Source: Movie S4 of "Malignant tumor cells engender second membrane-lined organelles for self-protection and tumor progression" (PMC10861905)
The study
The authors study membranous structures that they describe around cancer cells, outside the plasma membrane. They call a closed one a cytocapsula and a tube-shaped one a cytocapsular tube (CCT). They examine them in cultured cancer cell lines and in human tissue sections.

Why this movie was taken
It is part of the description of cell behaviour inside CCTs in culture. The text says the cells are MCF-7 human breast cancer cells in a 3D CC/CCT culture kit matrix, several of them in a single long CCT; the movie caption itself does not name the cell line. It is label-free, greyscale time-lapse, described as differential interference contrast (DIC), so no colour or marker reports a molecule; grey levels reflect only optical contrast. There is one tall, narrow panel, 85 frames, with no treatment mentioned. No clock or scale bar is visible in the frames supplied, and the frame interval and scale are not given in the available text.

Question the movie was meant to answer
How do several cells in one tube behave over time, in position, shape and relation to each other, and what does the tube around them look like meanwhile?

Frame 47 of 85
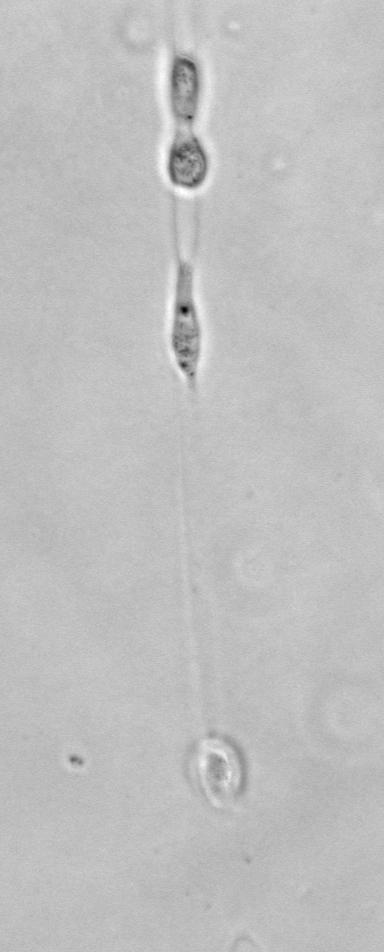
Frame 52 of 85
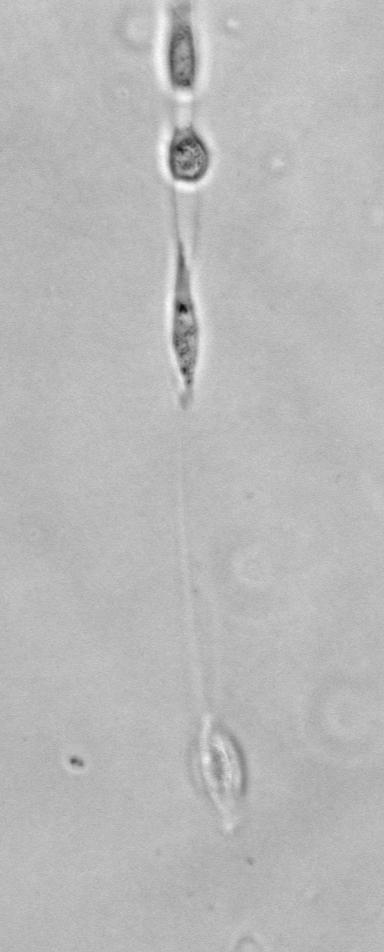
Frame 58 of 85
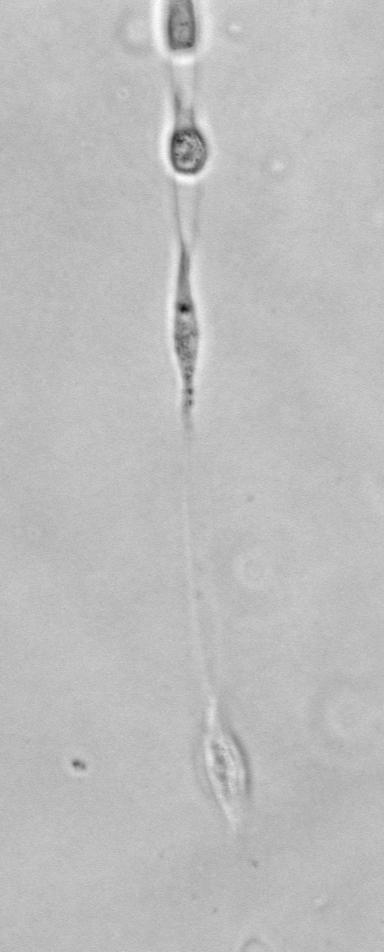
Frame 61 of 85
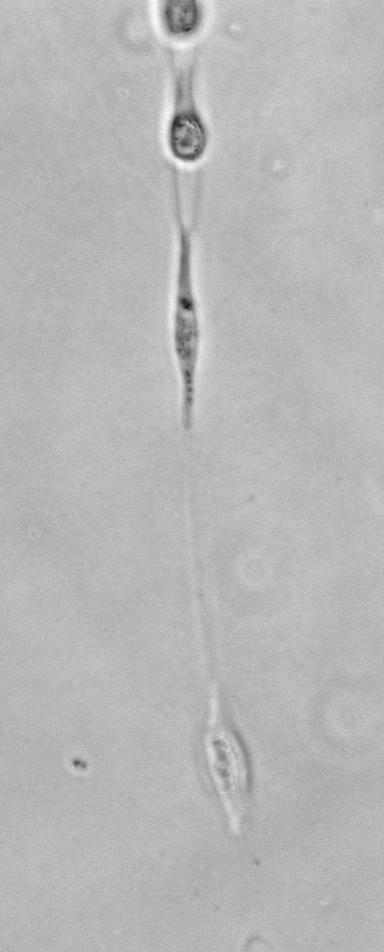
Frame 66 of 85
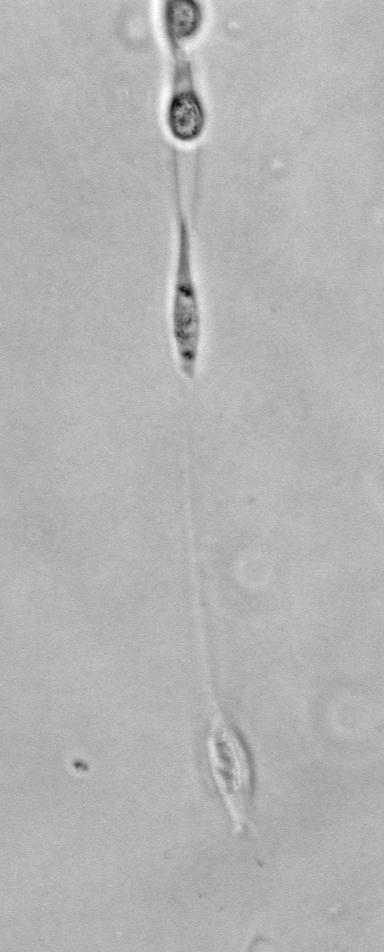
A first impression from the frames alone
Two separated cells stall, slip back slightly and restart together when the first cell breaks contact. Seen: as the first cell pulls out (about 49-53), the second cell's rounded body stops and slips back slightly. The third cell's dark spot stops and slips back over about the same frames, although a clear gap separates the two cells. Both bodies hold until about frame 58 and move forward again by 61-63. From about 34 to 66 their gap also stays nearly constant, although the third cell had been gaining before. The notes describe each stall but not the coincidence. Inference: losing contact may release tension that relaxes back along a shared elastic wall or matrix, or the third cell may sense wall tension or trapped fluid. Against a tight link: the third cell's front collapses at 68-73 while the second keeps advancing. Nearby specks also shift slightly, so some of the slip may be matrix movement.

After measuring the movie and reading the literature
Gel slips back as two cells separate
In one movie, at the one moment when the first cancer cell in a line pulled away from the second, the surrounding gel and the next two cells slipped back by about one to three micrometres, and the moving gel accounts for most of the third cell's net slip and about half of the second's.

What cannot be tested comes first. The movie holds one separation (1 of 1), one tube and no force measurement, so cause and mechanism are inferred.

The shared slip is real. The gap between cells 1 and 2 is brightest at frame 51. From the next frame cell 2 slips 7.5 px by frame 54 and cell 3's dark spot 5.3 px by frame 55, very roughly 2.5 and 1.8 um. Cell 4, the third follower, hardly moved, although its match is weak.

The gel slips too. Texture beside the tube had drifted forward until about frame 50, then moved back 4.4 px over frames 51-54; no other part of the movie exceeds 0.3 px. Of 60 gel patches, 57 moved back by more than 1 px. Tracked specks agree, and changes of window and filter do not remove it. The shift is greatest beside the tube and smaller at the edges, so it is mainly local strain with up to about 2 px of broader drift.

Subtracting local gel motion leaves -0.5 to 1.0 px of the third cell's spot slip, 1.2 to 2.5 px of its body slip and 2.5 to 4.5 px of cell 2's. The reader's refuting test is thus met for cell 3's spot, only partly for its body, and not for cell 2.

The order in time speaks against the simplest account. At frame 52 both cells had moved over 2 px and the gel under 1 px; the gel catches up by frame 54. The cells and tube may therefore pull the gel back, and cell 3 may have released its own grip: its body residual begins near frame 49, and the recoil is largest near its front. Passive relaxation of the linked cells, wall and gel remains the best reading. Sensing is not needed, but not excluded.

Other parts of the observation fail. Both cells slowed before the separation, cell 2 restarts well ahead of cell 3 (20.6 against 2-5 px in frames 55-60), their distance grows from 129 to 177 px, and outside the event their detrended velocities are weakly anticorrelated. Cell 3 also slips, further, at frames 67-72 without cell 2.

The paper describes elastic walls and single-cell migration, and marks cell 3 as changing direction near frame 63; I found no report of gel motion or this slip. Recoil on adhesion failure is known, as are neighbours linked through a deforming matrix. What is left is one modest case, and a caution: measure gel motion before inferring coordination in such a tube.

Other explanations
1. Cell 3 (or cell 2's rear) released its own grip, and the gel followed. For: cells lead the gel; cell 3's body residual starts about f49; recoil peaks at rows 250-310; cell 3 was slowing and growing a rear tip; the authors mark it as changing direction at 24:06 (about f63). Against: cell 2 moves in the same frame, next after the gap peak. About 35%.
2. Stage or focus drift. For: 57 of 60 patches shift the same way, and 1-2 px remain far from the tube. Against: the lateral gradient, rings at 0.4-1.5 px, cell 4 still. About 5% as main cause; it may add up to about 2 px.
3. Active sensing by cell 3 of wall tension or trapped fluid. For: cell 3 moves before its local gel does, and its body keeps a residual. Against: no clear net residual of the spot, slowing before the event, no shared restart. About 10%; not tested directly.
4. Tracking error from cell halos. Against: specks, windows, filters and synthetic shift. Under 5%.

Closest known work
Nearest: PMC6414652 (opened): cells stretch a deformable fibre matrix and adhesion failure gives sudden recoil with bead displacement. Same: abrupt release of a matrix that had been displaced, seen in fiducials. Differs: a single cell goes forward; no followers, no tube. What is left as new: in one event, at a cell-cell separation, the slip includes a cell that was not touching the pair.
PMC10797481 (opened): endothelial cells communicate through matrix displacements measurable 200 um away. Differs: active response over hours.
PMC4499882 (opened): 3D invading cohorts release their grip intermittently. Differs: cohesive cohort.
PMC13117676 (opened): single-cell trains in channels, coupling limited mainly to adjacent cells. Differs: branch choice, no gel motion in the passages read.
PMC4398973 (abstract only): inter-cellular forces in contact inhibition. Differs: colliding hemocytes.

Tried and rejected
Whole-movie velocity cross-correlation of cells 2 and 3: no specific coupling after detrending; smoothed raw r=0.31 (0/68 and 3/68 shifts as high) reflects shared slow trends as well. Fixed-template tracking of cell 2 failed after about f61 and was replaced by frame-to-frame tracking. Cell 4 as recoil test: came out against the gel-carriage idea, with a weak match. Frame-by-frame order test: came out against simple carriage. Residual null over the movie: cell 2 has backward residuals only at this event; cell 3 also has larger ones at f67-72, when its front collapses and cell 2 keeps advancing, so slips by cell 3 are not unique to separation. S3 viewed: no comparable event. Not possible here: second separation, different-tube null, wall cutting, force measurement.

